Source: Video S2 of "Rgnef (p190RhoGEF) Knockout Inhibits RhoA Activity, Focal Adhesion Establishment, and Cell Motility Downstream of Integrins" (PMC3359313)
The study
The authors made a mouse in which Rgnef exon 24 is deleted by Cre recombinase, isolated embryo fibroblasts (MEFs) from e13.5 Rgnef−/− embryos and normal littermates, and tested what Rgnef does in cell movement, adhesion to fibronectin and RhoA regulation.

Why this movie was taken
It is the Rgnef−/− half of a pair of scratch wound assays; Video S1 shows normal (Rgnef+/+) MEFs. The caption calls the cells primary; the text also mentions immortalized MEFs. Cells were plated at 75% density on glass-bottom dishes coated with fibronectin (1 µg/ml), serum starved overnight, wounded with a pipette tip, washed, and filmed in growth medium with mitomycin-C (0.5 µg/ml). Single panel, phase contrast, no fluorescent marker, 10× objective, 37°C, 5% CO2. One image every 15 min over 8 h (33 frames). No clock or scale bar in the frames.

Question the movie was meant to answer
How do MEFs lacking Rgnef behave at and around a scratch wound over 8 h, and how far, if at all, does the gap change?

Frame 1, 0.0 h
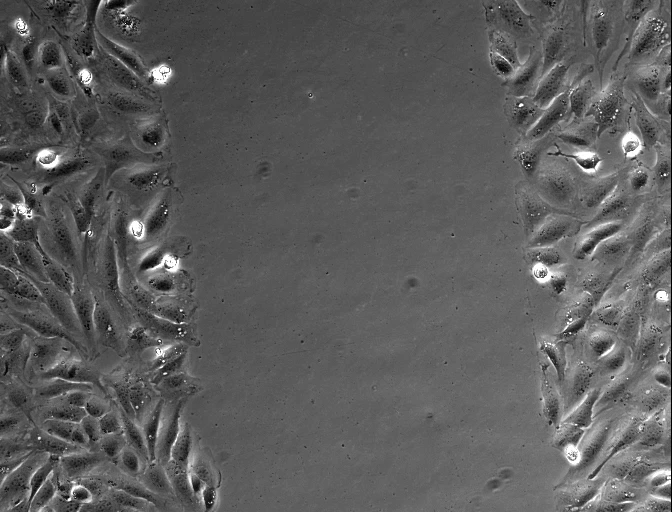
These fibroblasts from Rgnef-null embryos have just lost their neighbours along a scratch, leaving two facing sheets separated by a broad strip of cell-free substrate. Fibroblasts normally enter such a space by pushing out an Arp2/3-actin-driven lamellipodium, gripping fibronectin through integrins, and using RhoA-dependent actomyosin contraction to mature adhesions, haul the body forward and release the rear. Rgnef is an exchange factor that loads RhoA with GTP and, in other work, associates with FAK at focal adhesions. The experiment therefore asks whether cells lacking it can still turn free space into directed advance. Mitomycin-C should limit division, so any narrowing of the gap would mostly reflect spreading and migration.

At this point the cells remain well spread and crowded, mostly spindle-shaped or polygonal, with no shared orientation toward the gap: some edge cells lie along the margin, others point into it. Several edge cells already carry thin, ruffled skirts on their free side, so protrusion has probably begun since wounding, and losing Rgnef has not abolished spreading. No cell has crossed into the open strip. The scattered rounded, phase-bright cells, some at the margin, are poorly attached, damaged or possibly mitotic; a single frame cannot tell which.

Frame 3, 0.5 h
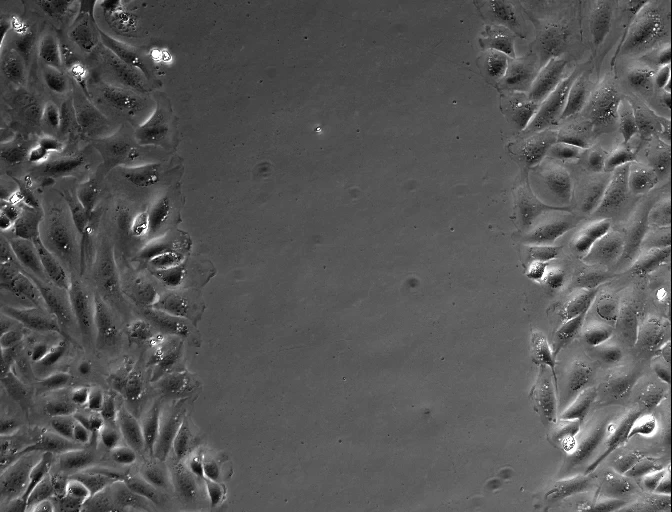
The edge fibroblasts are now converting free space into protrusion, and both sheets advance slightly while their nuclei and cell bodies largely hold position. Along the margins, the thin skirts widen into broad, ruffled lamellipodia within half an hour, the largest fan coming from a small cluster of edge cells on one side. This fits Arp2/3-driven actin growth outrunning rear traction, so the early narrowing is mainly spreading. Rgnef-null cells can evidently direct protrusion toward the open side; whether they can haul their bodies after it remains untested.

The earlier question about the rounded cells is partly answered. In each sheet, behind the margin, at least one round cell elongates, pinches and gives two adjoining bodies, which looks like cytokinesis. Mitomycin-C, a DNA crosslinker, probably came too late for cells already committed to mitosis. RhoA drives the cytokinetic ring, mainly through Ect2 in other cells, so Rgnef appears dispensable there. One rounded edge cell instead flattens again, so it was still viable.

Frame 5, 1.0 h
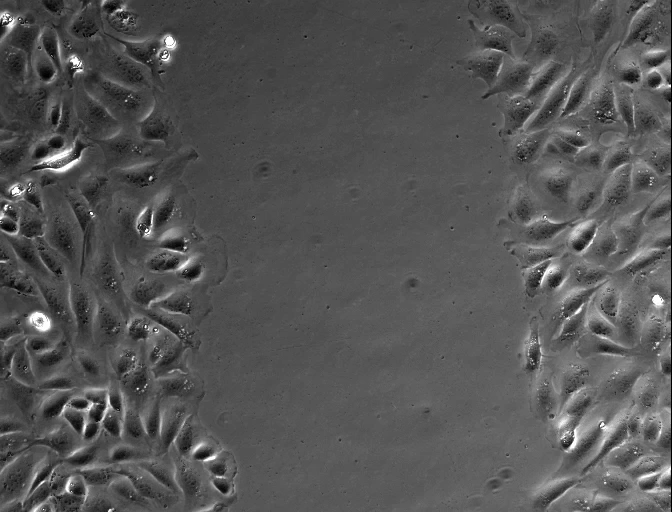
The edge fibroblasts are starting to bring their bodies along behind their protrusions. In the most active cluster, the lamellipodial fan advances again, and this time the nucleus-containing bodies behind it shift toward the gap too. On the opposite margin, a small group near one end turns outward and sends several pointed protrusions into the space. So Rgnef-null cells can generate at least some forward traction, probably with RhoA activated by other exchange factors. Advance remains patchy: one edge cell narrows into a spindle lying along the margin rather than pointing across, and the gap stays wide.

Cell division also continues. One bright, rounded cell deep in the sheet becomes lobed, and two flattened, adjoining cells soon occupy its place, consistent with completed cytokinesis and rapid readhesion to fibronectin. Elsewhere a flat cell contracts into a spindle and then a bright ball within half an hour, probably entering mitosis, although detachment is possible. If it divides, the mitomycin-C block is still incomplete.

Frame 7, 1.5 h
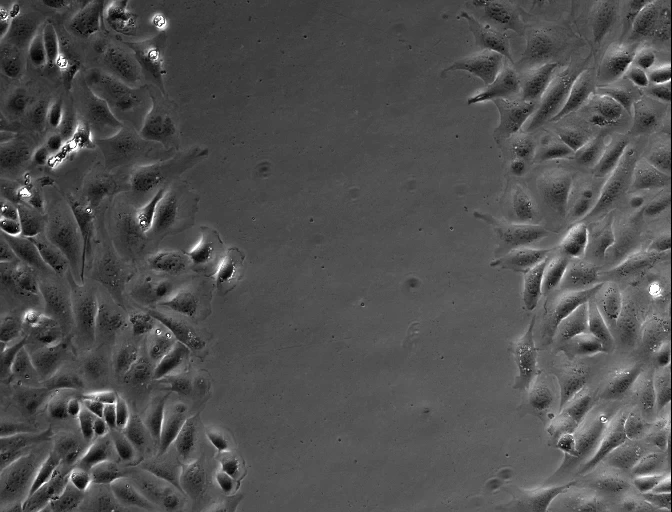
The leading Rgnef-null fibroblasts are now moving as whole cells. In the most active cluster, two edge cells carry their bodies outward, and the foremost body moves farther than its lamellipodial front. The broad shared fan gives way to compact crescents ahead of thick, bright-backed bodies. Contraction and rear release are therefore catching up with protrusion, probably using RhoA activated by other exchange factors, although phase contrast cannot show this. The facing sheet advances differently, with several tapered processes reaching into the gap, and the spindle lying along that margin broadens toward the open side. Most cells behind barely move, so the gap narrows only modestly and unevenly.

The bright ball deep in the sheet splits into two lobes and then largely flattens, supporting mitosis and an incomplete mitomycin-C block. Elsewhere in the same sheet, a different bright spindle rounds up, then stretches into a beaded string within half an hour. Blebbing during cytokinesis and apoptotic blebbing could both look like this, and its shape at this point does not separate them.

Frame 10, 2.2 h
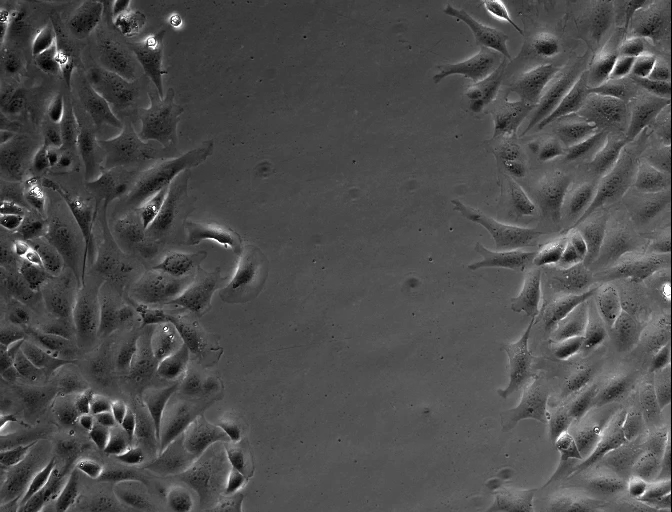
The Rgnef-null leaders are now polarising and starting to part from the sheet. The foremost fibroblast spreads its compact front into a broad crescent lamellipodium and carries its body forward. Its companion stretches into an arc, still touching it, while bare substrate opens behind them. Forward traction is therefore beating some cell–cell adhesion. A neighbouring edge cell draws its nucleus up behind a long process, so protrusion, contraction and rear retraction can work together without Rgnef. On the facing margin, tapered cells reach farther outward, but one pointed process collapses back toward its body, probably because its adhesions failed to mature. The gap narrows clearly opposite these leaders and also lower down, where edge cells of both sheets push outward, but little along its upper part.

The beaded string resolves into a bridged dumbbell by 1.8 h and into flattened bodies by 2.0 h, which favours blebbing cytokinesis over apoptosis. Another cell in the same sheet rounds up and becomes two-lobed within about half an hour, so division still escapes mitomycin-C.

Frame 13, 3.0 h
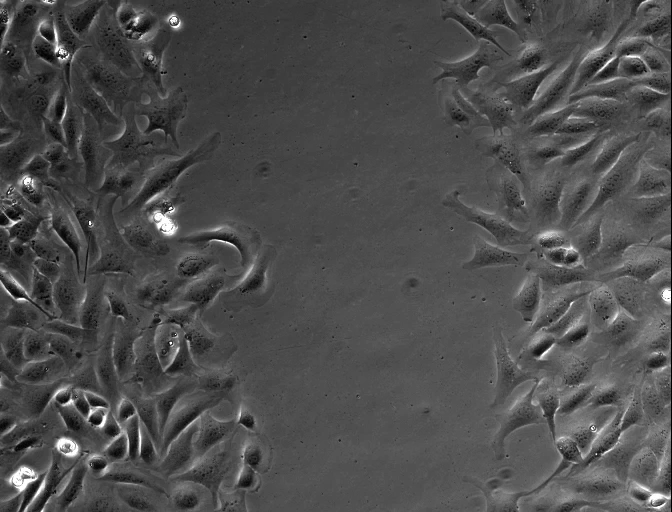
The leading Rgnef-null fibroblasts keep advancing as a linked pair, with the follower now doing more of the work. The arched companion opens its own lamellipodium beside the foremost cell and carries its body outward, while its rear draws into a long, thin tail. Rear release therefore lags behind front traction, although the tail alone cannot be blamed on missing Rgnef. The foremost body also moves on, but its broad fan narrows. On the facing margin, a compact edge cell spreads a fan into the gap within about 15 minutes and shifts its body after it, while others lower down reach partly along the edge. The gap narrows unevenly again.

Behind the margin, a tight group of compact cells loosens and opens spaces, so contacts there are remodelling without clear movement toward the wound. The earlier two-lobed cell flattens into adjoining cells, supporting division. Another cell behind the leaders rounds up and becomes lobed, either dividing or blebbing.

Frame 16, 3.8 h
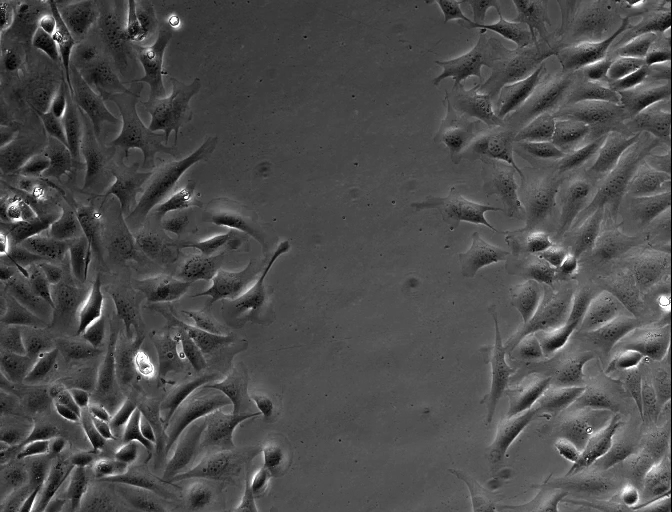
The most advanced Rgnef-null leader stalls while other edge cells take over the advance. Its body slips back and along the margin, leaving a long, thin process with a small ruffled tip, so it still protrudes but no longer converts that into forward movement. Its arched companion frees its tail, so rear release works, yet its body gains little ground. Elsewhere on this margin, compact edge cells carry broad, thin skirts and bodies outward. Opposite, one cell extends a long process and pulls its nucleus after it, while a lower neighbour narrows into a spindle along the margin. Migration persists, but directional persistence varies; only the normal cells can show whether this reflects Rgnef loss.

The lobed cell behind the leaders flattens into adjoining cells, supporting division. A spread cell deeper in the sheet rounds up, leaving branched retraction fibres, probably for mitosis. Another rounds up on its own fibres at 3.2 h, is replaced by two facing bodies by 3.5 h, and these are already spread at 3.8 h, so it too probably divided and its daughters regained adhesion to fibronectin quickly.

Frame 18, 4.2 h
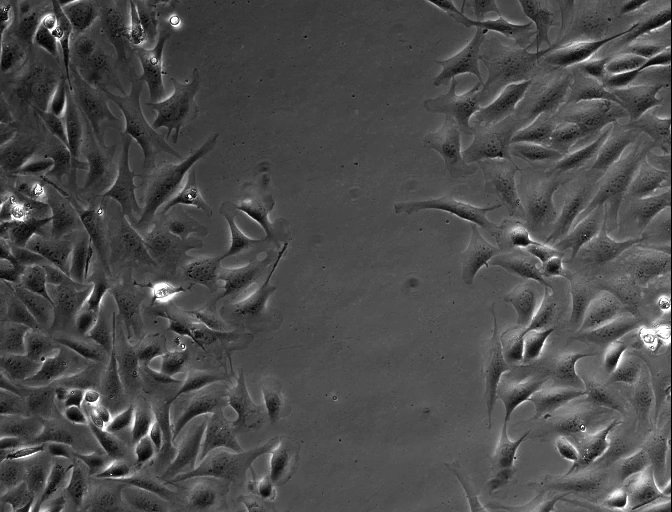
The Rgnef-null companion cell now regains the lead while the stalled leader gives up its forward process. The companion carries its body outward and opens new protrusions on its free side, with another cell drawing up behind it. The leader's process loses its ruffled tip and thins to a fibre while its body stays put, so protrusion there has probably lost its adhesive support. On the facing margin, one fibroblast stretches into a long, narrow shape reaching farther into the gap, whereas cells further along spread broad fans. Leadership thus changes hands and the gap narrows only a little.

The cell with branched retraction fibres flattens into two separating bodies, supporting division. A nearby spindle rounds up, then two adjoining bodies take its place within a frame, probably another division. A third cell behind the leaders rounds up on retraction fibres, and one in the opposite sheet becomes bright and lobed. Cells entering mitosis this late were probably already in G2 when mitomycin-C was added, so starvation had not arrested them all.

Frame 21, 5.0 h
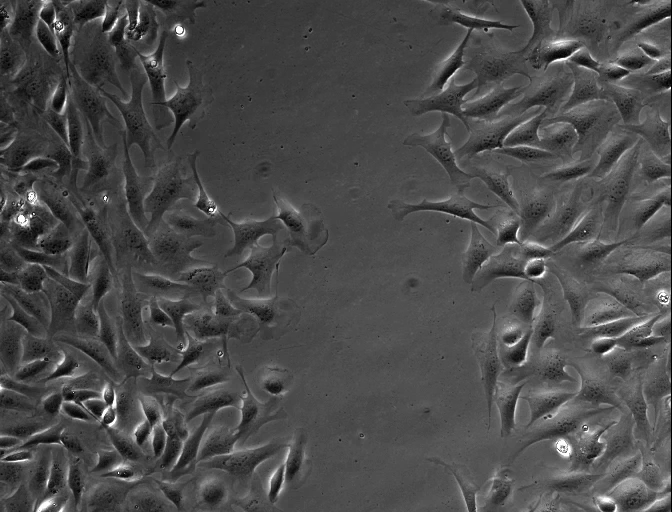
The Rgnef-null companion cell makes the clearest advance of this interval by coupling a broad lamellipodium to movement of its whole body. Its crescent front opens into bare substrate and the nucleus-containing body follows, so the gap narrows noticeably here. A follower remains attached behind it and is tethered by a thin process to a cell nearer the sheet, making a loose chain; tension through these contacts could steer or restrain the leader. The former leader's abandoned process shortens to a remnant. On the facing margin, two upper cells extend tapered fronts outward, but the long narrow cell hardly gains ground. Rgnef loss thus permits sustained migration in some cells, without coordinated advance.

The rounded cell behind the leaders is replaced within 15 minutes by two flattened bodies, probably daughters, although no furrow was caught. The bright, lobed cell in the opposite sheet flattens, while another there rounds up, its fate still open.

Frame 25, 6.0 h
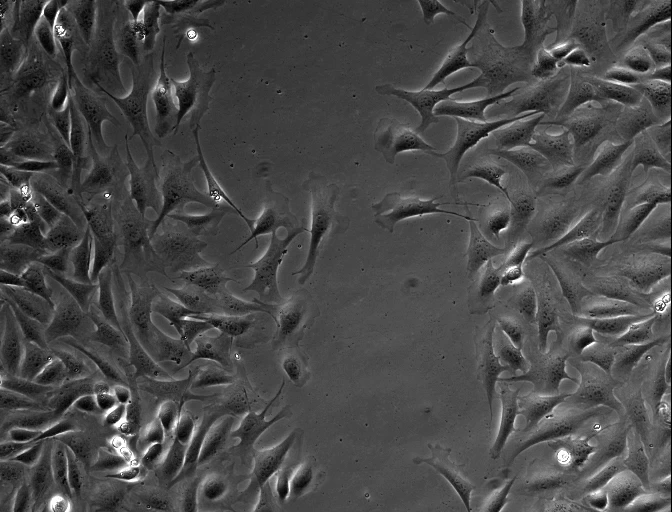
The Rgnef-null edge cells on the facing margin now convert long protrusions into whole-cell movement, so two opposing leaders come close, though they do not touch. The long, narrow fibroblast that had hardly gained ground pulls its nucleus forward and thins its rear into drawn-out retraction fibres. The cell above it also brings its body outward behind a ruffled front. Traction therefore outpaces rear release: these rears detach, but slowly. Opposite, the companion cell carries its body forward, then elongates along the margin, keeping a broad lamellipodium on its free side and at most a thin link to its followers. Losing that chain has not stopped it. Other edge cells lower down shift modestly, so about half of the starting gap is still open, most of it above and below these leaders.

A bright spindle behind the facing margin gives compact adjoining bodies, probably by division. Deep in the other sheet, a contracting spindle becomes a bright, beaded string; given the earlier reversal, apoptosis and blebbing cytokinesis both remain possible.

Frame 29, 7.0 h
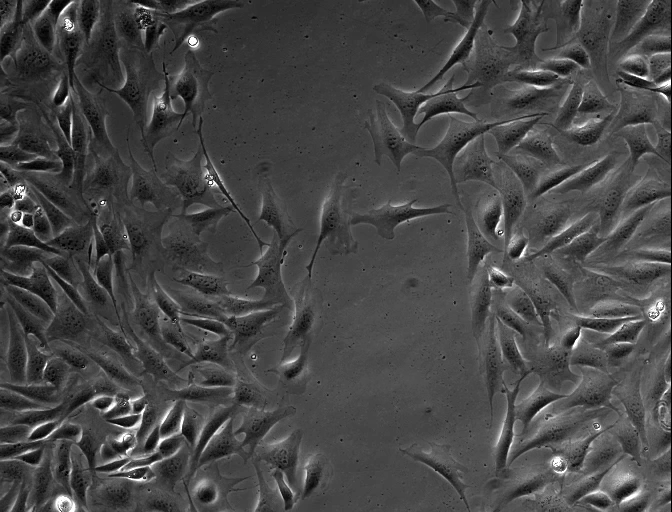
Two Rgnef-null leaders from opposite sheets now meet, the first contact across the wound. The long facing fibroblast frees its trailing fibres, shortens its rear and carries its body forward, while the companion cell advances its lamellipodium to meet it; their edges touch by about 6.8 h. Rear release can therefore be completed without Rgnef. Because that freed rear now ends on bare substrate just short of its own sheet, this is two cells meeting in the gap, not a continuous bridge. The long cell's broad front becomes a narrow tip at contact, possibly early contact inhibition of locomotion, though stable adhesion cannot be judged. The companion's body advances while its tail stays anchored near its old position.

This is not sheet closure: the gap stays wide above and below. The upper facing cell swings its front along the margin, and a lower one pushes outward but gains little with its body.

The beaded cell deep in the sheet gives way to flattened, elongated bodies within 15 minutes, favouring blebbing cytokinesis or reversible contraction over apoptosis. Another cell nearby briefly draws in its edge without becoming a bright ball, so entry into mitosis is not shown. The cell that rounded up in the facing sheet at about 4.8 h is still round over two hours later, far longer than the others that divided, so it may be arrested in mitosis or dying.

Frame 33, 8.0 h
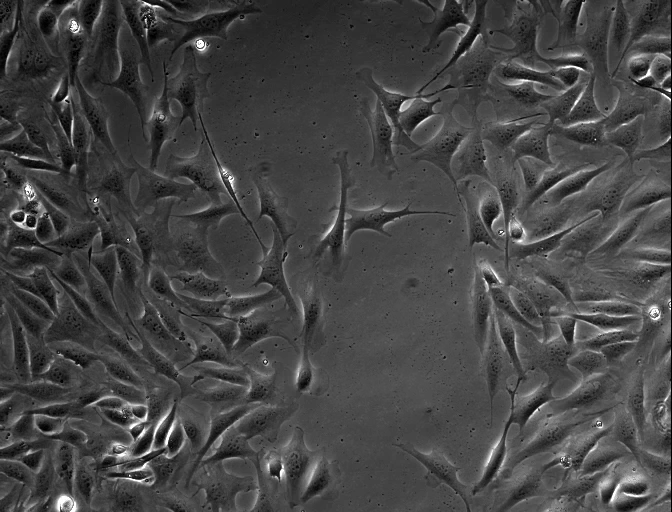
The contact between the two Rgnef-null leaders holds for the hour without drawing the sheets together. The long facing fibroblast presses its body closer and broadens its end against its partner, drawing its rear into a long, thin process that hardly moves. The companion releases its old tail, loses much of its broad fan and becomes a narrow cell lying across the contact, with a front extending along the gap. That turn fits contact inhibition of locomotion, in which a cell stops advancing toward the cell it hits (PMC4761371), though neither cell retreats, so some adhesion probably forms.

Below, two edge fibroblasts align into a chain: the lower carries its compact body along the margin and slightly outward behind a thin skirt. The lower facing cell gains little.

The long-rounded cell in the facing sheet shrinks to a dark, granular remnant by about 7.5 h without dividing, so it has probably died; mitomycin-C damage is one possible cause. Another, at the border of the opposite sheet, has stayed round since about 6 h.

At 8 h a little over half of the starting gap is covered, leaving roughly 40–45% cell-free. Cells without Rgnef protrude, translocate and release rears, but advance individually and inconsistently. Whether this is impaired closure requires the normal-cell movie.

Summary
Fibroblasts close a scratch by pushing out actin-driven lamellipodia, gripping fibronectin, pulling the body forward by contraction and releasing the rear. The Rgnef-null cells do all of this, but each at its own pace. By 0.5 h edge cells broaden lamellipodia while their bodies largely hold position; by 1–1.5 h the bodies follow. From 2.2 h leaders begin separating from the sheet. At 3.8 h the foremost cell stalls, and by 4.2–5.0 h its companion takes over, moving behind a broad lamellipodium. Facing cells send out tapered processes and, by 6.0 h, bring their bodies forward with slow, drawn-out rear release. Two opposing leaders touch at about 6.8 h and stay in contact to 8.0 h, while other edge cells lie along the margin. Cells behind the edge move less; some apparently divide, so new cells may add slightly to the advance, and at least one probably dies. RhoA activity was never visible; a role for other exchange factors remains a guess.

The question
The movie answers this clearly for the Rgnef-null cells. Both sheets advance, and the cell-free area falls to about half of its starting value by 6 h and to roughly 40–45% by 8 h, so a little over half of the gap is covered. It does not close: one pair of leaders meets in the middle, with open substrate above and below. Cells protrude (0.5 h), translocate (1.5, 5.0 h) and release rears (7.0 h), but direction and persistence vary, and leaders detach instead of advancing as a continuous front. In Video S1, normal cells start from a similar, slightly narrower gap, cover about half of it by roughly 4 h, meet in several places by 6 h and leave only small slits and pockets at 8 h. In this pair, then, cells lacking Rgnef close the gap more slowly. With one movie of each genotype, and possible differences in cell density, only replicate measurements and Rgnef re-expression can assign the difference to Rgnef.

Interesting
First, rounded cells repeatedly give two adjoining bodies, even after 4 h, despite mitomycin-C. Cells already in G2 may escape the drug, so Rgnef would be dispensable for their cytokinesis. I am fairly sure of several divisions, less of those without a visible furrow. Faster imaging with labelled histone, plus EdU, would test this.

Second, rounding has more than one outcome. Two cells became beaded (1.5 and 6.0 h) and then gave flattened bodies, which fits blebbing cytokinesis. One in the facing sheet stayed round from about 4.8 h for over two hours and shrank to a granular remnant by 7.5 h, which looks like mitotic arrest or damage followed by death. My confidence is fairly high for these outcomes and low for mechanism. A RhoA FRET sensor, a caspase reporter and labelled histone, in both genotypes and without mitomycin-C, would separate these.

Third, leaders swap roles, trail long tails and, on meeting, narrow or turn along the gap without retreating. Weak cell–cell adhesion or partial contact inhibition could explain this. Single cells also run ahead of the sheet in Video S1, so detaching is not peculiar to Rgnef loss; whether tails, turning or persistence differ is unknown. Tracking many leaders and collisions in both genotypes, with labelled paxillin and N-cadherin and Rgnef re-expression, would test it.

